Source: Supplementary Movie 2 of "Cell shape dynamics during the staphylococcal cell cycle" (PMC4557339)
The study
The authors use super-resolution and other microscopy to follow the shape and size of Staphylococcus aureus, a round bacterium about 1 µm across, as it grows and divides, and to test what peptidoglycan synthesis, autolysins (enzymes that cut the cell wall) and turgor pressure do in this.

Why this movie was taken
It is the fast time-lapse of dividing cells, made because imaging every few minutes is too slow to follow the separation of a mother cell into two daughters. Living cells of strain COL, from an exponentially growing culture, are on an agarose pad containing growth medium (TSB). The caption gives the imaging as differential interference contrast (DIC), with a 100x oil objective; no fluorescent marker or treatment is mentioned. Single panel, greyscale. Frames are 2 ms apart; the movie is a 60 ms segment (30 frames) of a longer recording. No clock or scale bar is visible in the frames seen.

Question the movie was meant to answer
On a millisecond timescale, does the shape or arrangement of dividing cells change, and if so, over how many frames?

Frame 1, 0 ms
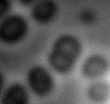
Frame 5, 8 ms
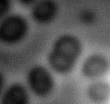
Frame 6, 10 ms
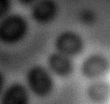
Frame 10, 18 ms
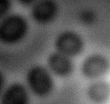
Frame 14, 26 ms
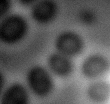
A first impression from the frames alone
The lower daughter loses most of its pale centre at the pop while its sister keeps hers. Seen: in frames 1-5 both compartments have a distinct pale centre. From frame 6 the upper daughter still has one, but the lower daughter is more evenly grey and stays so to the end. The notes do not discuss this. Inference: the most likely cause is that the lower daughter tilted or moved in depth, so the hinge opened partly out of the image plane. The projected 16% lengthening and the oval outline would then not give the true three-dimensional change. Less likely is a real change in the optical thickness or cytoplasmic density of that daughter, for instance through water or solute movement in one cell only.

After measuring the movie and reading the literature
One daughter's pale centre fades as cells split
In the one Staphylococcus division filmed here, the pale spot in the lower daughter fades by about half within a single 2 ms frame, and simple optics of two rounding cells lying at slightly different heights can explain this, although a small tilt cannot be ruled out.

When a staphylococcal cell finishes its septum, the halves snap apart within 2 ms. Before the snap each half shows a pale centre in a dark ring. The first reader saw the lower daughter lose most of hers while the upper kept it.

What cannot be tested comes first: the file holds one division, the other movie is slow membrane fluorescence, and there is no focus series. The step is seen; its cause is inferred.

The step is real. It lies between frames 5 and 6, the only jump in the film. The lower centre, normalised to its ring, falls from 0.193 to 0.108, with 25 of 25 later frames below 5 of 5 earlier ones; the upper goes from 0.359 to 0.348. A rim-independent filter agrees (8.3 to 3.6, against 9.4 to 9.5). But the lower centre is weakened, not gone, was weaker from the start, and at broader scales the upper fades too.

A pale centre in transmitted light is a lens pattern shaped by focus and form, not a picture of contents. I simulated a mother of the paper's size becoming two rounder daughters, with depth and refractive index fixed. In 9 of 9 settings the lower centre falls from 0.19 to 0.04-0.14, if the halves lay 0.11-0.16 µm apart in depth beforehand. On sides clear of neighbours, the lower edge was indeed broader before the snap. Against this, no single setting matches both daughters: the upper is predicted at 0.42-0.44 or 0.24-0.27, not 0.35. Averages over all free-side angles, some facing a dark neighbour, show neither the prior offset nor the predicted deeper rim. The account is adequate, not precise.

A new tilt remains possible. On clean sides the lower edge broadens slightly more than its sister's (+0.27 against +0.15 px). In the model, a vertical shift of 0.1 µm away from focus would broaden it by about 0.7-1.6 px beyond the static case and nearly erase the centre, while the opposite shift would brighten it. So a large vertical shift is disfavoured, but a smaller one, or rotation in place, is not. A density change of 10-20% moves the centre by only 0.01-0.04; it is unlikely, though changes up to about 10% cannot be resolved.

The paper prints the event in Fig. 2a without comment. Fast hinged separation and changed daughter orientation are known. What is left is a caution for this movie: the fading should not be read as a change in density or as proof of tilt. Multi-plane fast imaging would settle it.

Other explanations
(1) New tilt or depth movement of the lower daughter at the pop (about 0.3, may add to the above). For: on clean sides its outer edge broadens slightly more than its sister's, 3.44 to 3.71 px (+0.27) against 3.07 to 3.22 (+0.15), placebo 0.05; this corrects my first draft, which said there was no selective blur. Its weakest-curvature axis turns (16 to 139 degrees modulo 180), but the upper's also turns (17 to 171), and these nearly isotropic peaks define axes poorly. Against: in the model 0.1 µm away from focus would broaden the edge by about 0.7-1.6 px beyond the static case and drop the centre to 0.02-0.06; 0.1 µm toward focus would raise it to 0.23-0.34 (observed +0.27 px and 0.11). So a vertical shift of 0.1 µm or more is disfavoured within this model; a smaller shift, or rotation about a fixed centre, is not excluded.
(2) One-sided density or water change (about 0.05). A 10-20% lower index changes the normalised centre only 0.01-0.04 at the lower cell's depth and lowers rim depth. The all-angle rim fall favours it, the clean-side value does not. Changes up to about 10% cannot be resolved. The paper reports no significant volume change at splitting.
(3) Lost overlap with the sister's ring or septum (about 0.08 alone, contributory): explains lightening of both septal sides; additive estimate for the lower centre is -1.7 against about -6 seen.
(4) Noise, global focus, duplicated frames, scaling (about 0.02): checks speak against.

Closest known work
Nearest paper opened: PMC4557339 (source; passages and figures): same event and its <2 ms split; the fading is printed but not described. PMC4999543 (opened by passages): rapid hinged separation with shape conversion and rotation about a hinge, phase contrast at 10 ms; no daughter-specific intensity or out-of-plane measure in those passages. PMC7427965 (opened by passages): popping often leaves hinged daughters whose relative position changes; no intensity steps. PMC12607732 seen as abstract only. Zhou 2015 (Science), recalled from memory, was not returned by title search and a guessed id was not in the collection: untested. Left as new: only the measured one-sided fade in 1 event, with no new biology shown.

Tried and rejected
Global focus shift, drift, repeated frames, display scaling. Illumination gradient: normalisation keeps the step. Halo superposition: too small for the lower centre; the converse estimate is contaminated by a neighbour. Frame-6 transient dip. Separate areas or volumes: the pair merges into one contour. My first claim that the lower outer edge does not blur more than the upper's was wrong on clean sides and is withdrawn. Shift of 0.1 µm, thinner, narrower and taller daughters, and 10-20% lower density were simulated. Hessian script failed in a check, redone in a check.

